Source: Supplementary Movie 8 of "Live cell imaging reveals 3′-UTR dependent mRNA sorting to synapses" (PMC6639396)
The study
The authors use MS2 live-cell imaging in cultured rat hippocampal neurons to ask whether the 3′-UTR of Rgs4 mRNA affects how an mRNA is transported in dendrites, and whether neuronal activity and the RNA-binding protein Staufen2 play a part.

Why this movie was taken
It is a representative recording behind the transport measurements, in which granules are tracked and their speed, displacement and direction are scored. It shows a dendrite of a 14-days-in-vitro neuron, with no drug treatment mentioned, co-transfected with a reporter mRNA (LacZ, MS2 stem-loops, Rgs4 3′-UTR) and the GFP-tagged MS2 coat protein that binds the stem-loops. Single panel, one channel: GFP, apparently in inverted grey (dark = more GFP); granules of reporter mRNA should appear as dark spots. Coloured arrowheads were added by the authors to mark chosen granules. Spinning disk, 63x, about 15.3 frames per second; printed clock 0 to 29.988 s; playback 2x real time. Scale bar 10 µm. Which end of the dendrite faces the cell body is not stated for this movie.

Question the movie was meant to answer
Do reporter mRNA granules move along the dendrite, and if so, which way and how far?

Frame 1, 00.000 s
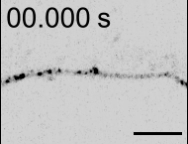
This dendrite is carrying reporter mRNA packaged with proteins into granules, which the neuron can deliver far from the nucleus for local translation. GFP-tagged coat protein binds the MS2 stem-loops in the LacZ reporter, so a compact GFP spot reports one or more mRNAs and not the protein they encode. In other work, kinesin and dynein motors pull such granules along microtubules. Because dendritic microtubules have mixed polarity (PMC5746200), a granule can run either way, pause or reverse, and many mRNA particles show no run at all during a minute of imaging (PMC10946522). The Rgs4 3′-UTR is thought to recruit proteins such as Staufen2 that could bias this traffic; the recording tests whether granules move, which way and how far.

At the start the mRNA is unevenly distributed over roughly 38 µm of shaft. One half holds a string of discrete granules of unequal brightness, ending at a large accumulation that bulges to one side of the shaft, probably several granules clustered, perhaps near a spine or branch point. Beyond it, about 13 µm of dendrite has only weak, grainy GFP, either unbound coat protein or dim granules, before bright granules reappear at the far end. That sparse stretch should make any traveller easy to follow. A single frame cannot separate moving from docked granules. The cell body is outside the view; the authors' direction labels for this recording place it beyond the granule-rich end.

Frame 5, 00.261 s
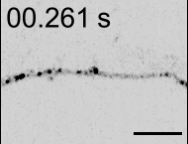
The bright mRNA granules hold their places over this quarter second: the string in the granule-rich half, the large accumulation and the granules at the far end are all where they were, to within flicker. That does not yet mean they are docked. A motor-driven granule at about 1 µm/s, a speed typical of microtubule transport in other work, would cover only about 0.26 µm, less than the width of one spot here, so slow or paused transport cannot be excluded. What the interval does argue against is a fast run or free diffusion of the bright granules, which suggests tethering or simply large, slow-moving particles.

The weak GFP in the sparse stretch and the faint spot beside the shaft, possibly a spine, change grain from frame to frame without a consistent direction. Camera noise and rapidly diffusing unbound coat protein would both look like this, so no traveller can be identified yet.

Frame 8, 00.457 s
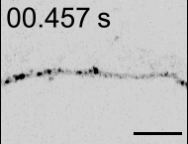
One faint mRNA granule in this dendrite may be starting to move while the bright ones hold still. At the outer end of the sparse stretch, a dim speck has crept about 0.4 µm outward, toward a resident granule there, shifting the same way in small steps since the start. That is close to 1 µm/s, as expected of a motor, but still less than one spot width, so noise in a weak signal is not excluded.

The bright granules in the string, the large accumulation and the granule at the far end keep their spacing. Over the 0.46 s recorded so far, a granule carried steadily at 1 µm/s would have moved nearly half a micrometre, so sustained transport at that speed now looks unlikely for them. They are probably paused or anchored.

Two fainter granules, one in the string near the possible spine and one just past the sparse stretch, look weaker than before without changing place. Coat protein binds the MS2 stem-loops tightly, so mRNA unloading in a fifth of a second is improbable; noise or slight movement out of focus explains it better.

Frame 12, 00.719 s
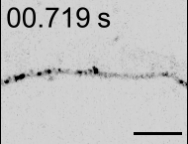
A faint mRNA granule is now running outward at the outer end of the sparse stretch. It has covered about 0.8 µm since the start, always toward the resident granule just ahead, at a little over 1 µm/s. Such directed movement fits a motor on a microtubule better than diffusion, though the granule is dim and close to the noise.

The bright granule at the far end has shifted about 0.2 to 0.3 µm the other way, inward along the shaft, while the large accumulation and most granules in the string keep their places. Because those neighbours stay put, drift of the whole dendrite is an unlikely cause. The step is less than one spot width and not smooth from frame to frame, so jitter of a tethered granule, or changing overlap with the signal at the edge of the view, explains it at least as well as transport.

The other bright granules still look paused or anchored: at 1 µm/s they would have moved about 0.7 µm since the start.

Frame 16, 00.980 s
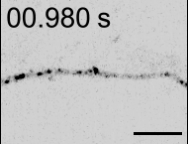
The faint mRNA granule in the sparse stretch has reached the resident granule ahead of it. It has gone about 1.2 µm outward since the start, an average of about 1.2 µm/s, and now overlaps that resident, so stopping, joining and passing cannot yet be told apart. This dim run shows that some mRNA was already moving in the first second.

The bright granule at the far end has not gone on to make a run. At 1 µm/s it should have advanced another quarter micrometre toward the sparse stretch, but it has slid back to within about 0.1 µm of where it began. The earlier shift is therefore better read as jitter of a tethered or paused granule.

The large accumulation and the main granules in the string also hold their spacing. After almost one second, they show no sustained transport at typical motor speeds. Anchoring to cytoskeleton or confinement in crowded cytoplasm could both hold them, and GFP alone cannot distinguish these.

Just beyond the accumulation, a few specks in the sparse stretch look slightly more distinct, but none keeps its identity long enough to show that mRNA has left the cluster.

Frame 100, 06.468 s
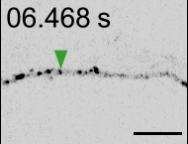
One reporter mRNA granule is now being transported along the dendrite, past neighbours that stay docked. The authors mark it as anterograde, so it is heading away from the cell body, toward the large accumulation. They first mark it near the granule-rich end at about 2.2 s, and it has since gone about 10 µm; its own signal can be followed from about 3.3 s, once it clears the brightest resident of the string. Over the last second it passes the resident near the possible spine and covers about 2 µm. Directed travel at more than 2 µm/s, roughly twice the speed I assumed earlier, is hard to explain by diffusion and points to a motor, probably on a microtubule. It skirts one side of the resident granule, so it may be using a separate track.

It now overlaps a fainter stationary granule without measurable slowing, though passing and joining cannot yet be separated. The rest of the string and the accumulation remain in place, showing that transport is selective among granules rather than bulk flow or dendrite drift. Meanwhile a dim unmarked granule ran about 3.7 µm the other way, from the outer resident into the sparse stretch, so traffic is already two-way.

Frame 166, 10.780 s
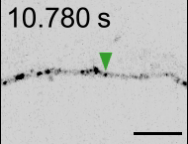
The transported mRNA granule has run past the docked granules and the large accumulation, and is now entering the sparse stretch. It has covered about 9 µm in 4.3 s, or 2.1 µm/s on average, always outward. Over the last second it passes through the accumulation's signal and separates on the far side at about the same speed, so it probably did not fuse or stop there. That fits processive motor transport on a microtubule bypassing the cluster. Overlap briefly hides the granule, so exchange with one released from the cluster cannot be fully excluded.

The fainter granule it overlapped earlier is still in place, so it passed rather than joined.

Most residents have not moved, but a bright one on the accumulation's approach side shifts about 0.5 µm outward within about half a second, just as the traveller passes it, then holds still. A brief tug or collision could explain the timing, as could a coincidental short step or exchange of material while the two overlapped.

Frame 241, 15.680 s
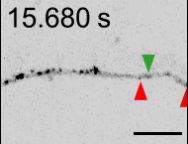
The dendrite continues to carry the reporter mRNA granule outward across the sparse stretch. The marked granule is about 9 µm farther on after 4.9 s, giving roughly 28 µm since the authors first marked it. It shows no lasting reversal, which supports processive motor transport on microtubules. It slows, however, from about 2.1 to about 1.3 µm/s over roughly the last two seconds, partly by hesitating for under half a second just beyond a newly marked faint granule. Crowding, a motor change or a less continuous track could explain this. The granule is now faint; defocus is more likely than bleaching, because the docked granules have kept their brightness.

The bright granule at the far end has slid gradually outward until it passed the edge of the view, so its tethering was loose or temporary. The newly marked faint granule stays put, now just behind the traveller, as do the accumulation and string. A dim unmarked granule meanwhile ran outward for about 5 to 6 µm through the string at 2 µm/s, so the marked run is not the only outward one.

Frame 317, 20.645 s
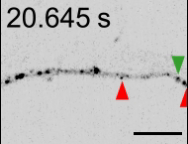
The dendrite is now carrying mRNA granules in both directions at once. The faint granule that the traveller left behind set off at about 16.7 s and is now about 3.8 µm nearer the accumulation, moving retrograde, toward the cell body, at about 1 µm/s. An unmarked dim granule ran outward through the same stretch and crossed it. Opposite-facing motors, or one motor type on microtubules of mixed polarity, could both explain this; bulk flow could not.

The first traveller did not run smoothly. At about 17.4 s, just short of a faint resident, it backed up about 1 µm in roughly half a second, then resumed at about 2 µm/s, passed the resident and rounded the bend. A tug between opposing motors, or recoil after brief detachment, could cause such a backstep; that the resident acted as an obstacle is only a guess. It is now about 6 µm farther out than before, but has slowed to about 0.4 µm/s, close to a pause.

The bright granule at the far end has slid back in from the edge of the view, so it is probably the earlier one wandering locally; a new arrival is not excluded. The accumulation and main string residents remain docked.

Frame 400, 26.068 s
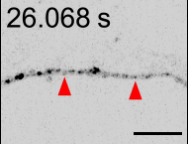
The dendrite is now carrying two marked mRNA granules retrograde, toward the cell body. The leading one has gone about 12 µm farther, past the accumulation and into the string. The second separated from beside the bright far-end granule at about 21.4 s, slipped past the paused first traveller without dislodging it, and has come about 10.6 µm inward to the middle of the sparse stretch. Both average about 2 µm/s, as expected of processive motors on microtubules. Their similar speeds suggest the same type of motor, but do not prove it. The leader has therefore accelerated from about 1 µm/s and did not stay at the cluster.

An unmarked dim granule ran outward at about 3 µm/s, through the string and the accumulation and on into the sparse stretch. It met the leader at the cluster's outer edge at about 22.4 s. Their overlap hides identities briefly, but both paths line up on either side, so crossing is likelier than two reversals.

The first traveller stood still for about 1.5 s, then moved off outward again and left the view at about 25 s. The bright far-end granule slid out of view as well. It was not the second returning granule, because both were visible as they parted. The main docked granules remain, although a fainter one crept slowly toward the accumulation.

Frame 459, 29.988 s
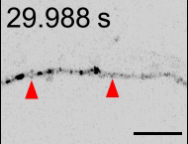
The dendrite's two retrograde mRNA granules now behave differently. The leader keeps its direction, covering about 7 µm more and slipping past further docked granules along the edge of the shaft, but slows from nearly 2 to about 1.2 µm/s. The second granule ran about 5.5 µm inward, stalled roughly 2.5 µm short of the accumulation, then turned back, retracing about 0.7 µm in under a second. Both are faint, so these tracks lean on the authors' markers. A dim unmarked granule ran outward through the sparse stretch at about 1.4 µm/s over the same seconds.

A reversal without contact with the cluster suggests a switch between opposing motors on one granule, or transfer to an oppositely oriented microtubule; recoil or diffusion after detachment could also produce so short a backtrack. The accumulation and main string residents stay docked.

Over 30 s, then, several mostly faint granules travelled either way, the longest outward for about 36 µm, while most bright ones stayed put. The authors' labels make the runs toward the far end outward and the others somaward. With so few runs in one dendrite, no net bias can be claimed, nor the Rgs4 3′-UTR's contribution judged.

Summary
The dendrite keeps reporter mRNA in two states: most bright granules stay docked, while mostly faint ones are transported past them. GFP coat protein on the MS2 stem-loops reports the mRNA itself. In the first second the bright granules only jittered, but one dim granule already ran about 1.2 µm outward. From about 2.2 s the authors mark a granule running anterograde, away from the cell body, from the granule-rich end. It passed the large accumulation by 10.780 s, backed up about 1 µm at 17.4 s, recovered, paused near the far end and left the view at about 25 s, some 36 µm from where it was first marked. At about 16.7 s a paused granule set off retrograde and passed the accumulation. A second retrograde granule separated from the far end at about 21.4 s, crossed much of the sparse stretch, then stalled and backtracked about 0.7 µm by 29.988 s. Several dim unmarked granules also ran, mostly outward. Speeds near 2 µm/s with long, straight runs fit motors on microtubules, probably kinesin and dynein, though no motor or microtubule was labelled.

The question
Yes, granules move along the dendrite, in both directions. The authors' labels make runs from the granule-rich half toward the far end anterograde and the opposite runs retrograde; the cell body itself is out of view. The outward granule covered about 36 µm, about 24 µm of it between 6.468 and 20.645 s at a mean of 1.7 µm/s including its backstep. The two retrograde granules made net runs of roughly 22 and 15 µm. These are minimum distances, because granules crossed the view's edge or the recording ended. Some faint stretches, above all the end of the leading retrograde run, rely on the authors' markers. At least five unmarked runs stand out from the noise at about 1.3 to 3 µm/s, so the marked granules undercount the traffic. One unperturbed dendrite cannot establish a net direction, nor test the 3′-UTR, activity or Staufen2.

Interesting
First, most bright granules stay docked while the travellers are mostly faint. Larger assemblies may be anchored more firmly, or motion and defocus may dim travellers. In other work 88% of β-actin mRNA particles in unstimulated dendrites were stationary (PMC10946522). The pattern here is suggestive; plotting calibrated GFP intensity against mobility across many dendrites would test it.

Second, travellers pass docked granules, and granules going the other way, mostly without disturbing them, sometimes along the shaft's edge. One resident did shift about 0.5 µm just as the outward granule passed. Docked cargo may leave neighbouring microtubules free, and dendritic microtubules of like orientation can form separate bundles (PMC5746200). Passing is well supported; separate tracks are a guess. Two-colour imaging with labelled, polarity-mapped microtubules would test this.

Third, two marked granules backtracked by about a micrometre or less: the outward one just short of a faint resident, then resuming, and the second retrograde one about 2.5 µm short of the accumulation. Opposing motors, a microtubule end, an obstacle or a local signal could cause this; detachment and diffusion remain possible. Confidence that the site matters is low with two short events. Mapping reversals relative to clusters, synapses and microtubule ends, then inhibiting dynein or kinesin, would test it.

